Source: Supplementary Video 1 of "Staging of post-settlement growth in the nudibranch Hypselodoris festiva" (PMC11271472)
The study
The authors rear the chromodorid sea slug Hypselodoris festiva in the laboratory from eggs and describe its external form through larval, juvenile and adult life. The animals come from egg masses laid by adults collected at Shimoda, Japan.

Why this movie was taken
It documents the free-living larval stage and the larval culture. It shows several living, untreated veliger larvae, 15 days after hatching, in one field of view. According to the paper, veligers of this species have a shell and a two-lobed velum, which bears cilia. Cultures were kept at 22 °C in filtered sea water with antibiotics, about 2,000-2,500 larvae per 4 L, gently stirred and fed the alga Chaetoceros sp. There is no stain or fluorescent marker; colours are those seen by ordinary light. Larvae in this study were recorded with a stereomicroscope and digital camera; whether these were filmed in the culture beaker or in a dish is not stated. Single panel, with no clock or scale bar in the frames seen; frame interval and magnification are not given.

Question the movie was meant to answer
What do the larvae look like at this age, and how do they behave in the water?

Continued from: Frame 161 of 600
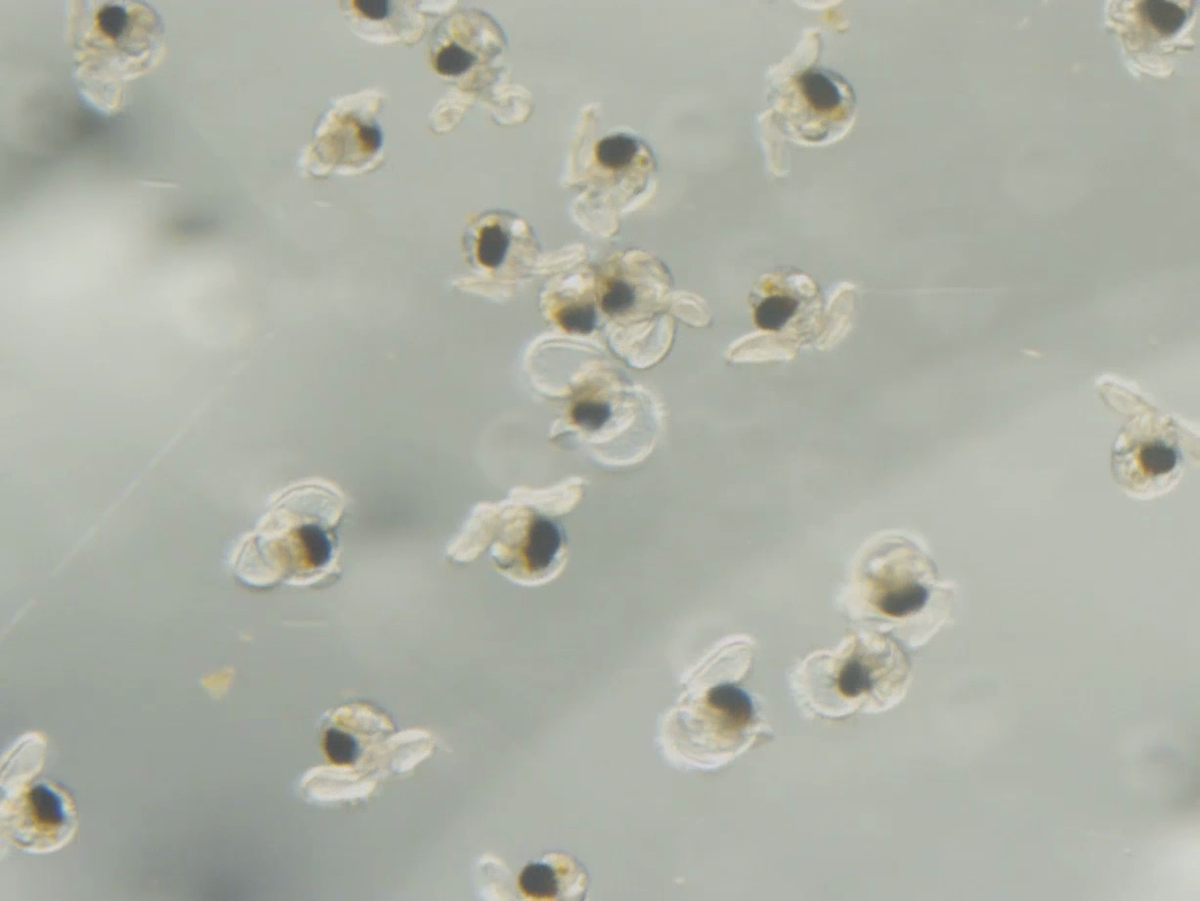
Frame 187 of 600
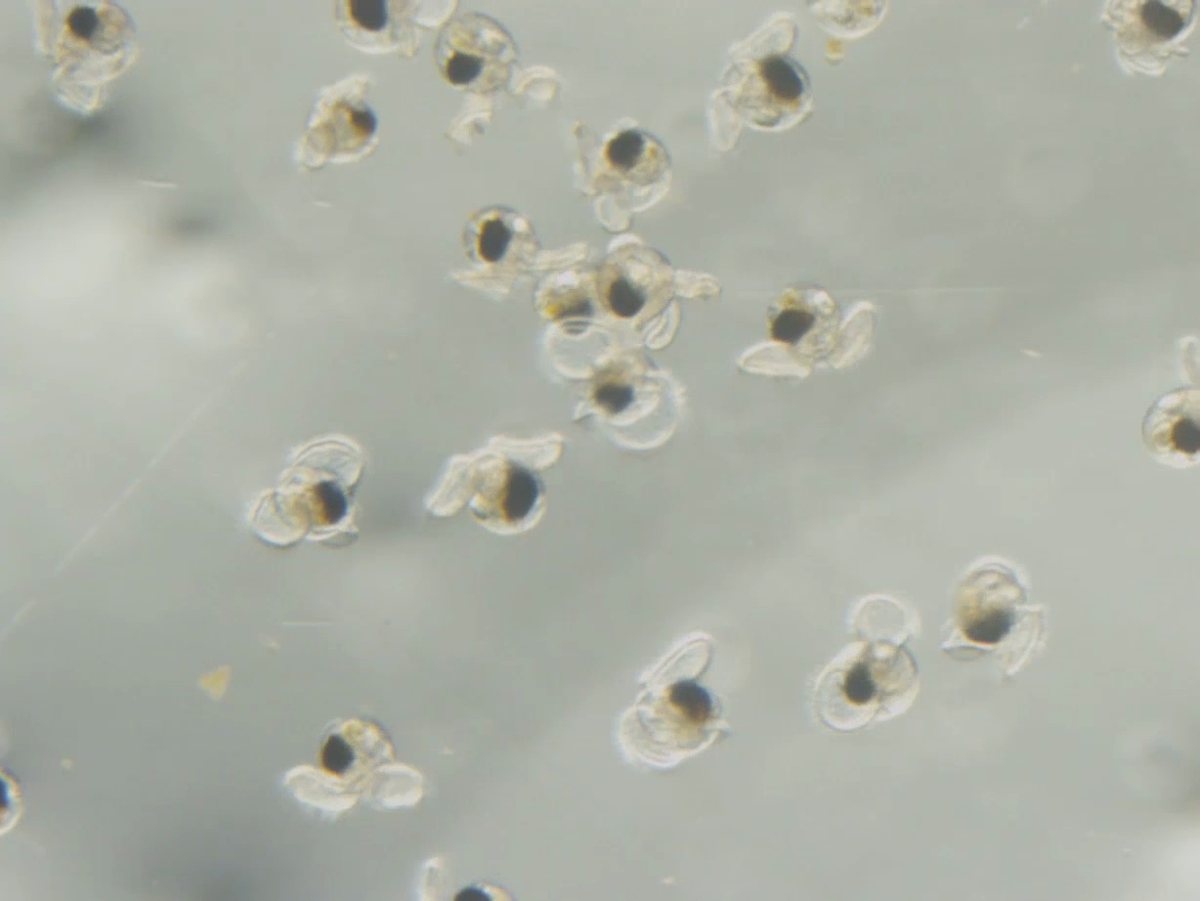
The lower-right encounter ends without withdrawal: the upper veliger moves off toward its own lobes, and its neighbour's missing velar lobe reappears beside it, then stands upright as a full, clear disc. The lobe was therefore not lost. Overlap or reversible bending could each have hidden it, though its swing upright as the other larva leaves allows a mechanical nudge.

In the central group, a larva rises until its lobe overlies a neighbour's dark mass, again with both extended. Near the top, one veliger's spread lobes become a hook and a thinner, ragged blade; lobe muscles may be bending them, but rotation would look similar.

Most travellers still go velum-first. An exception is the larva with the golden particle, which now moves back into view with the particle leading at a similar gap. That favours attachment over wake entrainment. Reduced ciliary lift could let it sink, but turning is possible, since its velum is out of view.

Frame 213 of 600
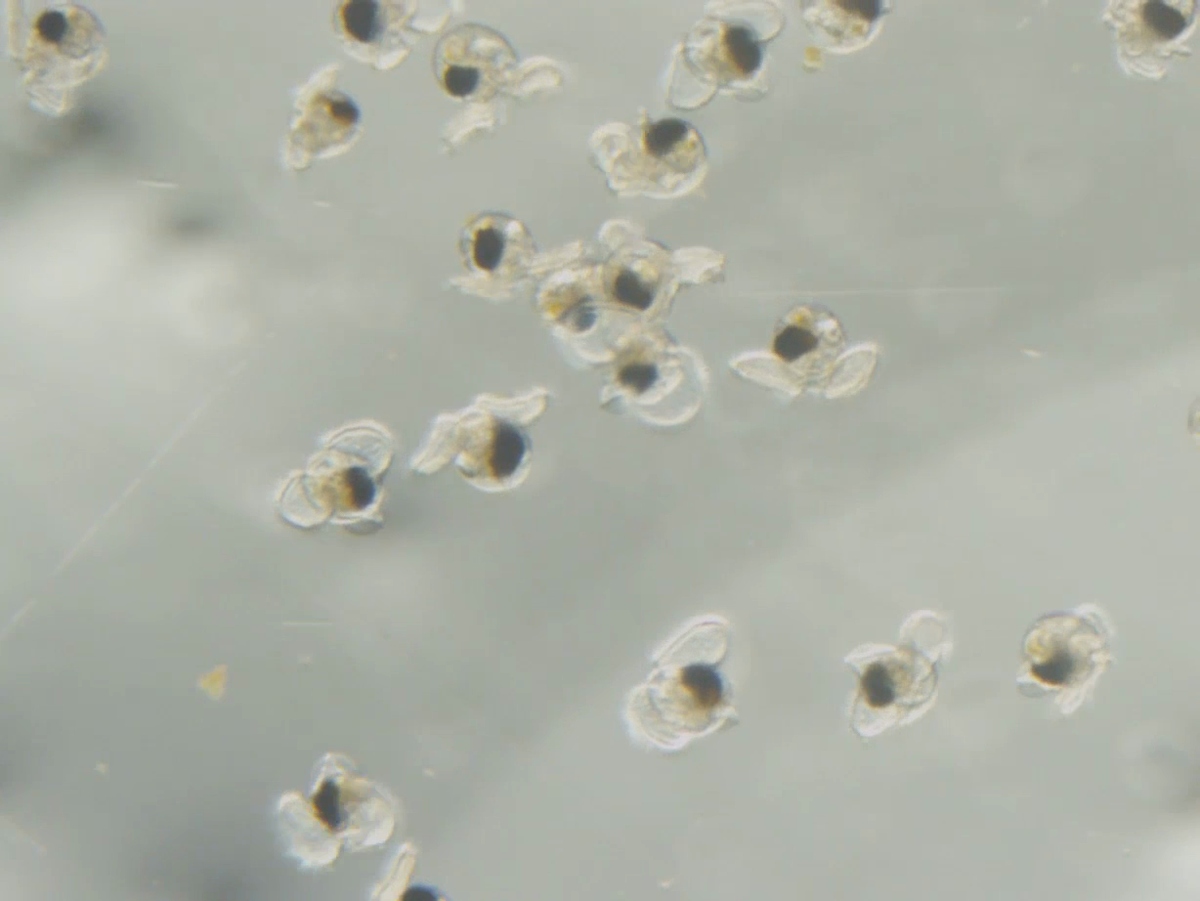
One veliger above the central group partly withdraws its velum, the first clear contraction. It slides sideways and stops as its lower lobe tip meets a neighbour's lobe in projection, while a lobe of another larva reaches its shell. Then, within a single picture step, both lobes fold back against the shell mouth and the lower tip recoils by about a quarter of a shell width. The foot-like flap, spread behind the dark mass, turns at the same moment into a thin rod beside it. Shell, golden viscera and dark mass keep nearly the same view, so a roll cannot explain this. In another nudibranch the larval retractor sends one branch to the velum and one to the foot near the operculum (PMC2822759), which would move both together. The timing suggests a response to touch or to the neighbours' flow, though a spontaneous twitch is possible; much of the velum stays outside.

Elsewhere, velar thrust works more gradually. The lower-left veliger descends lobes first, then tilts until its lobes flank the dark mass. At lower right, the departing larva continues toward its lobes while its former neighbour turns and its disc-like lobe tips over with no larva touching it. The free clump stays nearly still.

The golden particle keeps beside its larva as the shell descends further into view, again consistent with attachment.

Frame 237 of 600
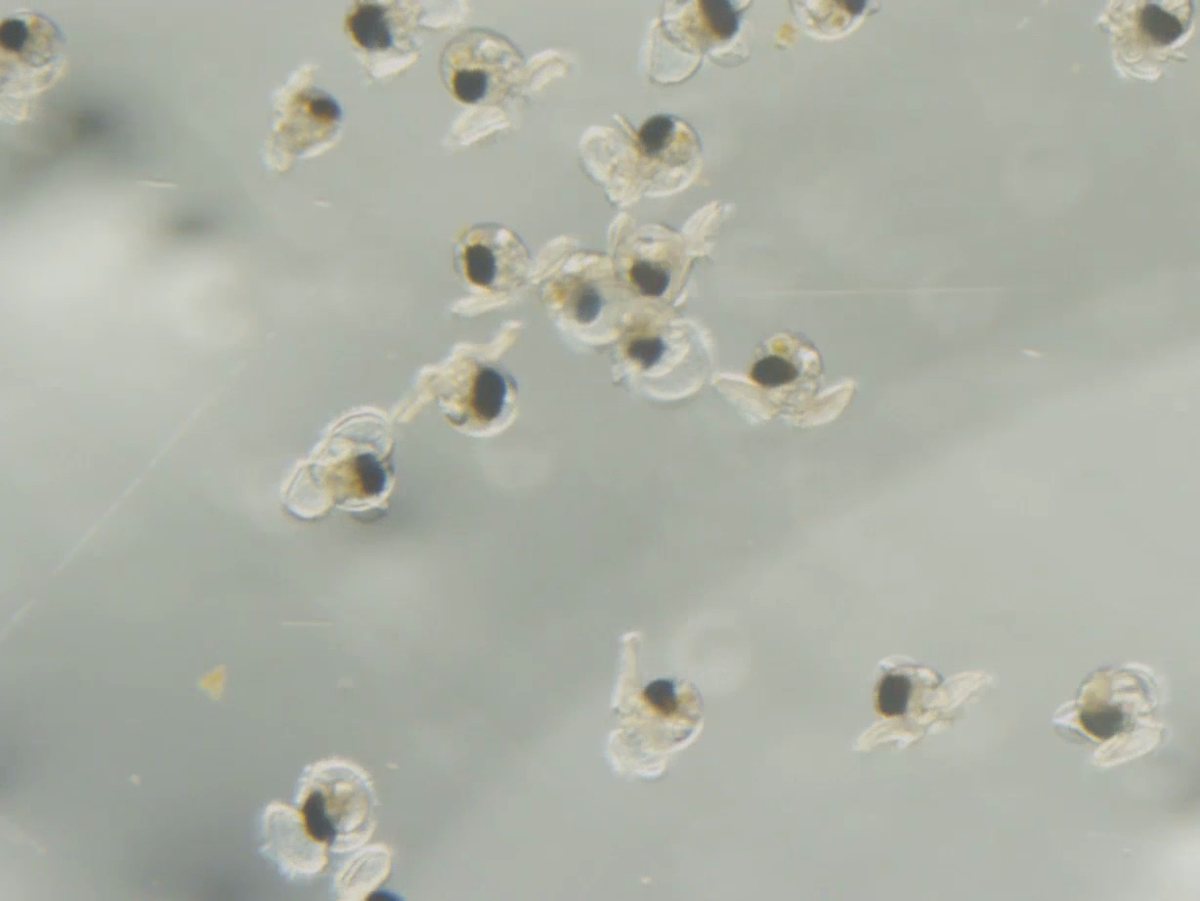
The partly withdrawn veliger above the central group slowly spreads its velum again. Its lobes, folded in one picture step, unfold over many: one opens into a disc beside the shell and the lower one begins to project past the shell edge, while the thin foot-like rod tilts outward and the dark mass keeps nearly the same outline. Fast folding and slow re-extension fit a brief retractor contraction followed by relaxation. The larva hardly travels meanwhile, as expected when the velum is not fully deployed.

A true roll looks different. In the lower central larva, the upper lobe narrows gradually from a disc to an upright blade as the rounded shell comes into view and both lobes end up on one side; shell and velum change together.

Velar thrust still carries other larvae lobes first: one below the central group climbs and another descends, each bringing a lobe tip close to a neighbour without withdrawal. The top-left larva moves sideways instead. The free clump stays put.

The golden particle follows its larva as the descent reverses, shifting slightly around the shell, as a tether or shell rotation would allow.

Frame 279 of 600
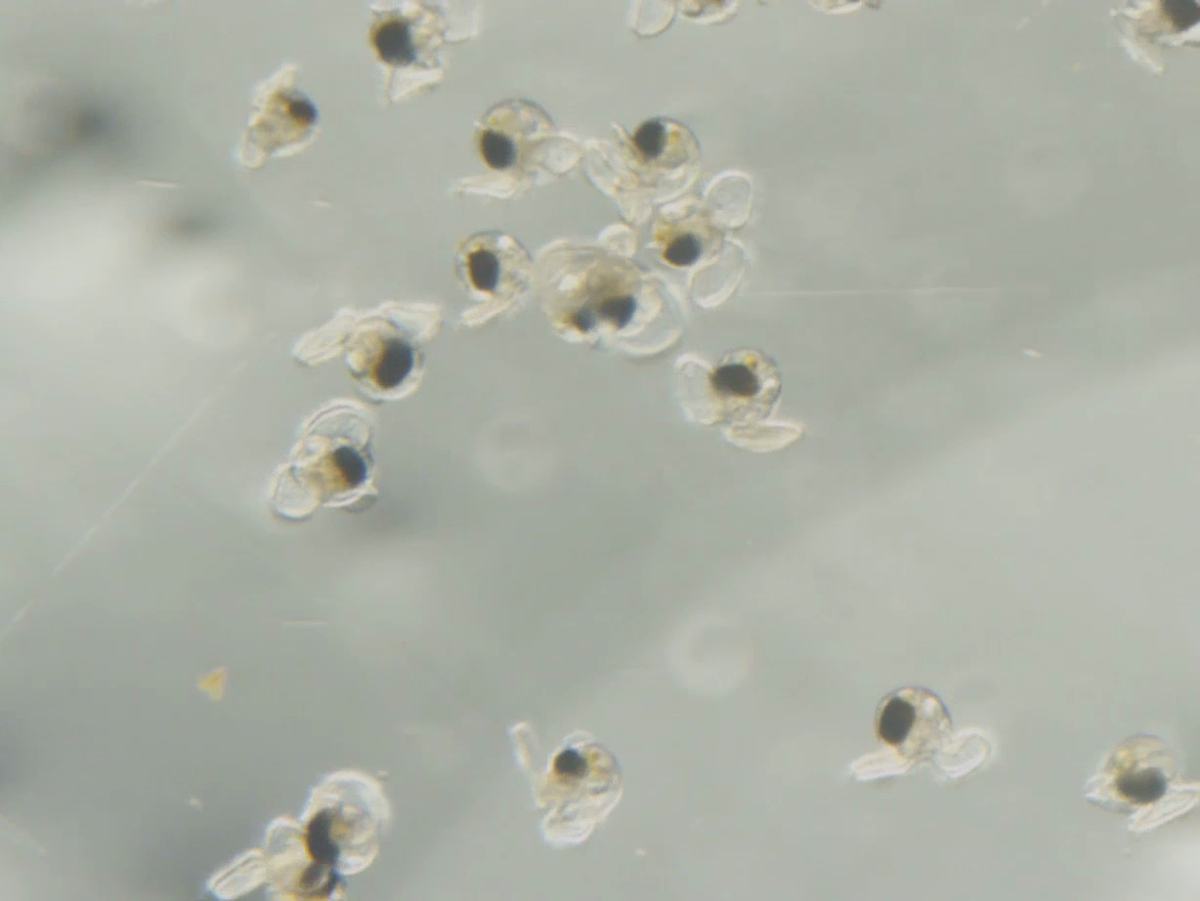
The veligers regroup, and the one that had partly withdrawn re-extends its velum. Its lower lobe now projects well past the shell again, about as far as before the contraction. A larva from above meanwhile descends toward its lobes until one meets this larva's lobe in projection, and this time both stay extended. Close approach therefore does not always trigger withdrawal, and actual contact remains unproven in both cases.

In the central trio, the upper larva swims out toward its lobes, which change gradually from blades to two clear discs as it turns, suggesting rotation rather than contraction. The lower member crosses over its neighbour, whose dark mass blurs, either because it lies at another depth or because it is seen through the other's tissues. It moves away from the clear disc beside it; if that disc is its lobe, this is another exception to velum-first travel, perhaps from tilted thrust or its neighbour's ciliary flow.

At the lower edge, another swims lobes first across a slower larva, while the lower central animal descends obliquely with its velum leading. The free clump still barely moves, so these divergent paths need active thrust. The golden particle leaves view with its larva, as attachment predicts.

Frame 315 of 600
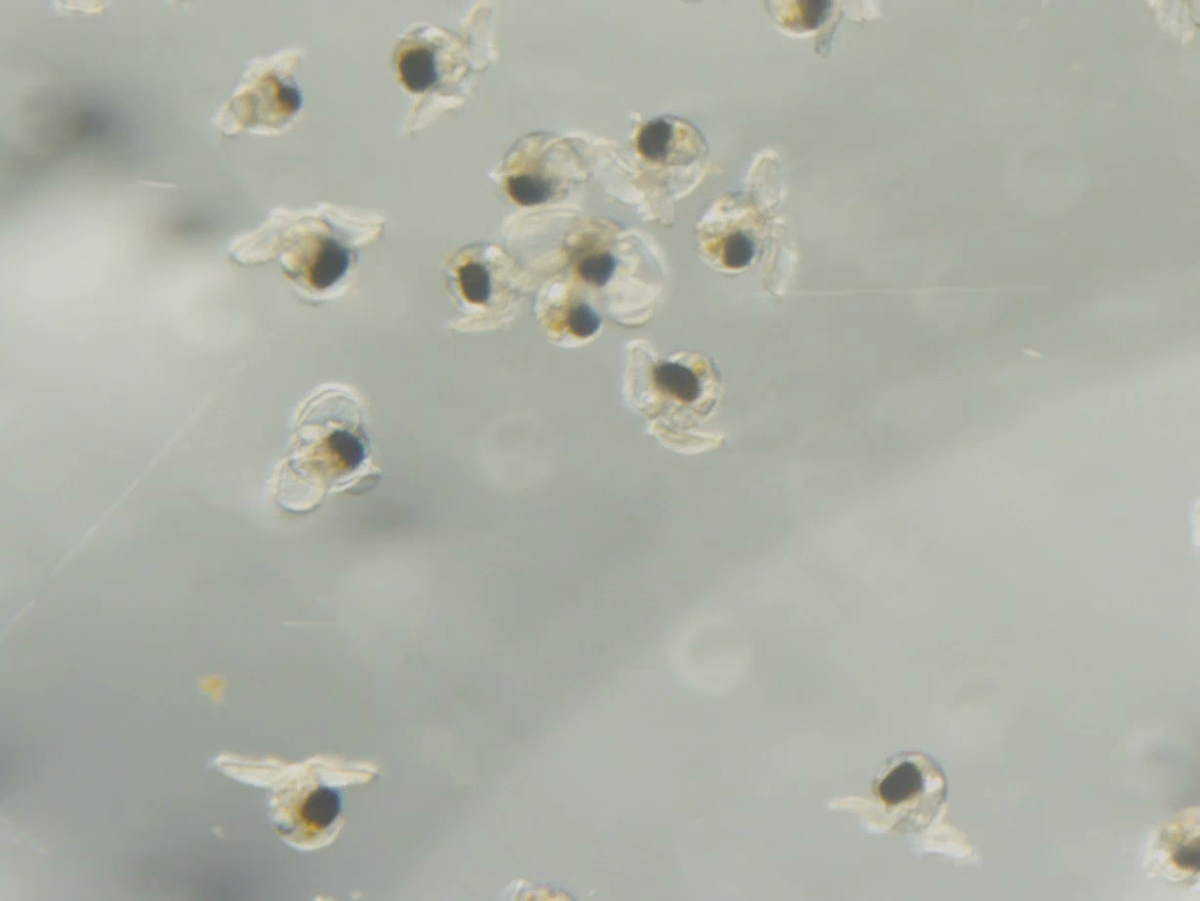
Opposed travel from separate velar thrust continues to disperse overlapping veligers. At the lower left, the crossing pair separates: one climbs lobes first, its velum ending as two edge-on blades spread above the shell, while the other leaves downward. Above them another larva climbs lobes first, although the neighbour below it, lobes equally extended, barely moves. The free clump stays almost still, so a shared current again fails to explain the difference, and lobe posture alone does not reveal thrust.

In the central group, the upper dark mass shifts away and leaves the lower larva sharper, while nearby animals stay equally sharp, so viewing through a neighbour's tissues probably caused its blur. The larva beside them continues toward its lobes, which narrow gradually from discs to blades, reversing their earlier change and strengthening rotation over contraction. The larva just below moves largely sideways, another exception to velum-first travel. The larva that had partly withdrawn keeps both lobes spread, and no new withdrawal is visible.

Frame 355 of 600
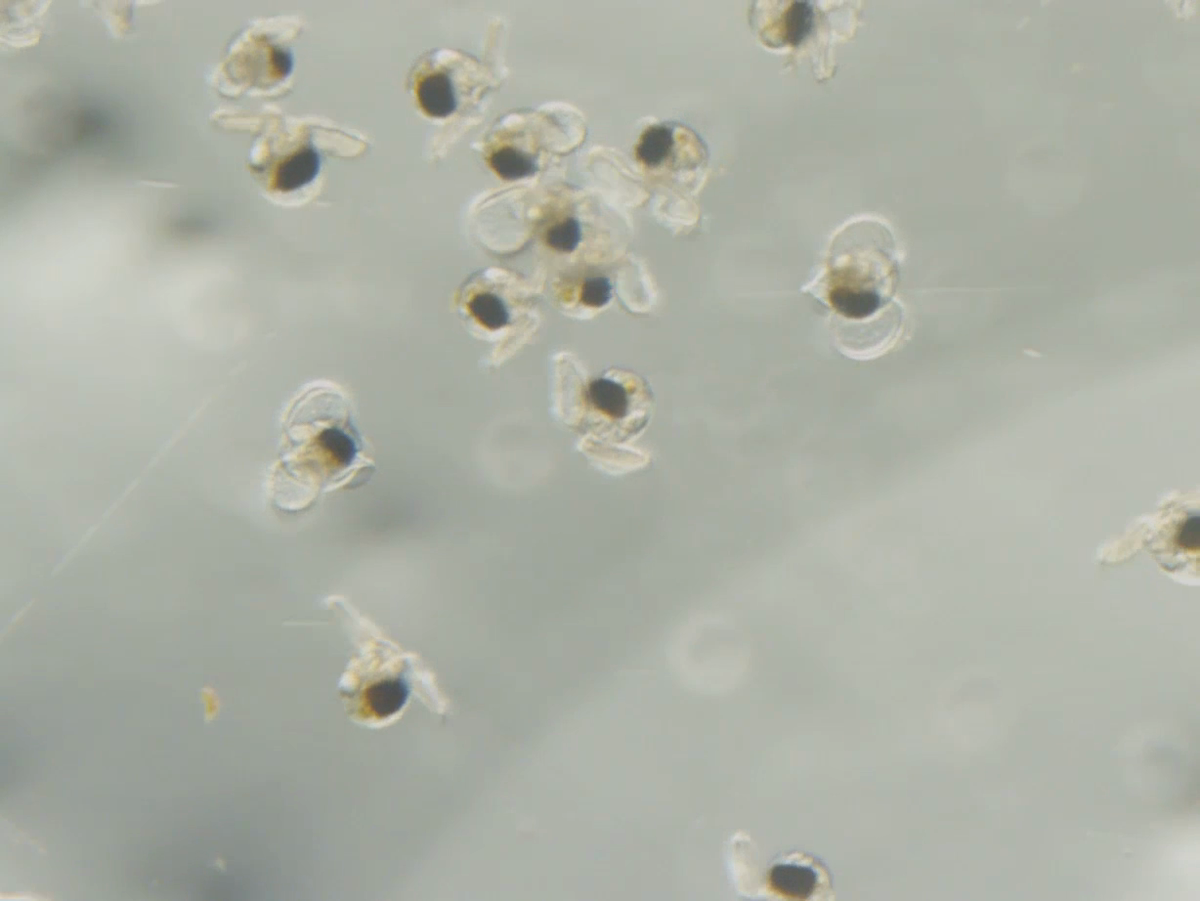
The velum steers the veligers as well as pulling them, and its flow probably moves a nearby particle. The lower-left larva first advances with both lobes edge-on and level. As one lobe tip comes beside the free golden clump, the whole velum tilts and the course veers obliquely toward the direction the lobes now face. Unequal ciliary thrust, re-angling by velar muscles or brushing the clump could cause the turn. The clump, almost still until now, turns and shifts about a quarter of a shell width against the larva's heading, fastest as the lobe passes, then nearly stops once the larva has left. Water driven backward by velar cilia would do this, as would a push from the lobe; no capture is visible.

The larva beside the central group moves away lobes first, then gradually rolls until the blades become two full discs and a pointed flap, probably the foot, shows on its trailing side. By contrast, the lobes-on larva lower left stays nearly in place and equally sharp, so strong net travel along our view is unlikely; balanced lift or contact fits better.

Elsewhere, larvae approach or part with lobes extended. Climb and descent mean directions within the image, since the camera's orientation to gravity is not stated.

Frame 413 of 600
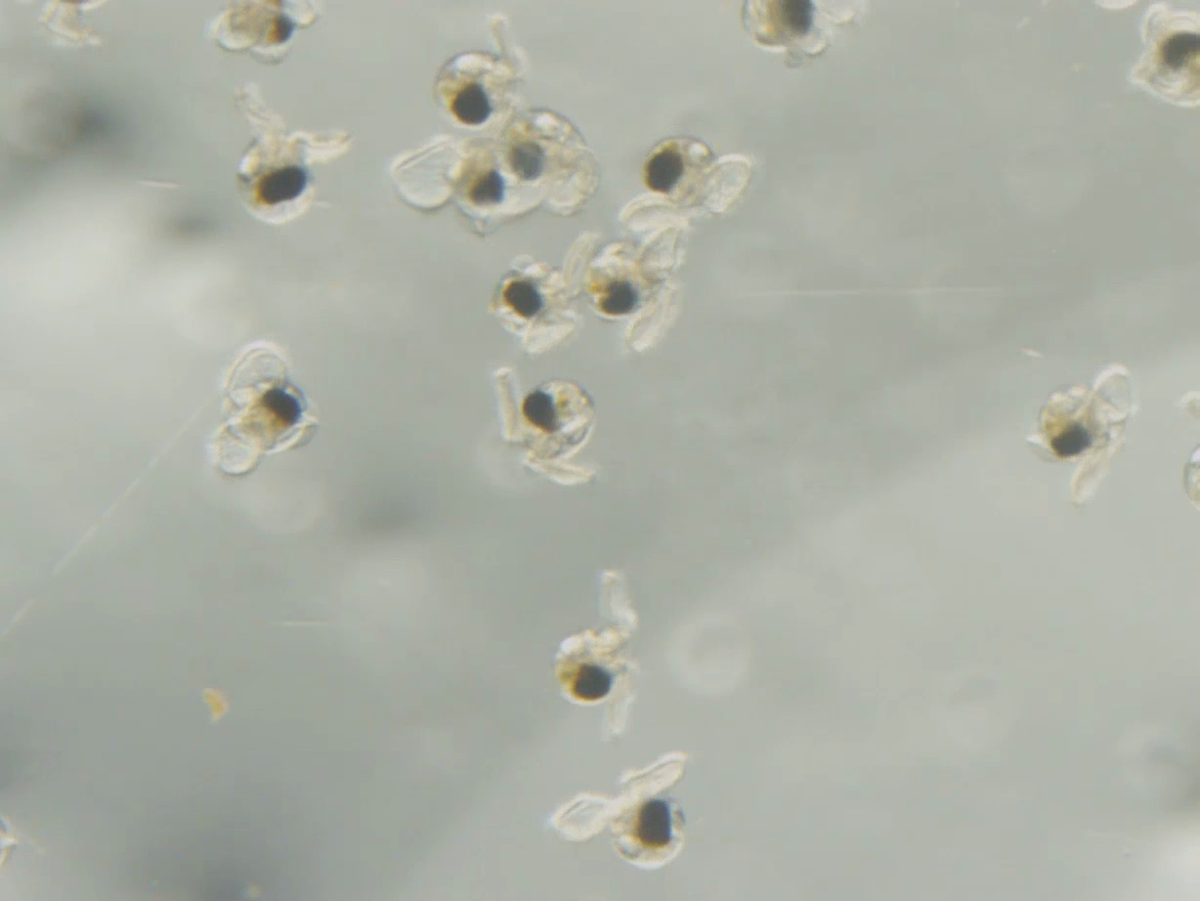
The veliger's velum sets its course. The lower-left larva turns until its edge-on lobes stand almost upright, and its path bends from oblique to nearly straight across, following the new facing. The larva that had shown two full discs rolls until both lobes lie ahead of the shell and travels obliquely lobes first, while the bottom one also follows its velum. The free clump hardly shifts.

Near the upper left, a nearly stationary larva raises one lobe and, more slightly, swings the other toward it, while its shell and dark mass change little. Their opposite swings favour velar muscles re-angling the lobes, although tilt out of the image plane could contribute.

In the central group, a larva moves toward its clear disc and overlaps its neighbour, whose dark mass turns pale, probably because it is seen through the other's tissues. Neither fully withdraws. The lobes-on larva at lower left, nearly stationary before, now travels about one shell width obliquely toward its velum side without a clear change in lobe posture, more than ten times the clump's shift, so renewed thrust from its own cilia is more likely than a local eddy.

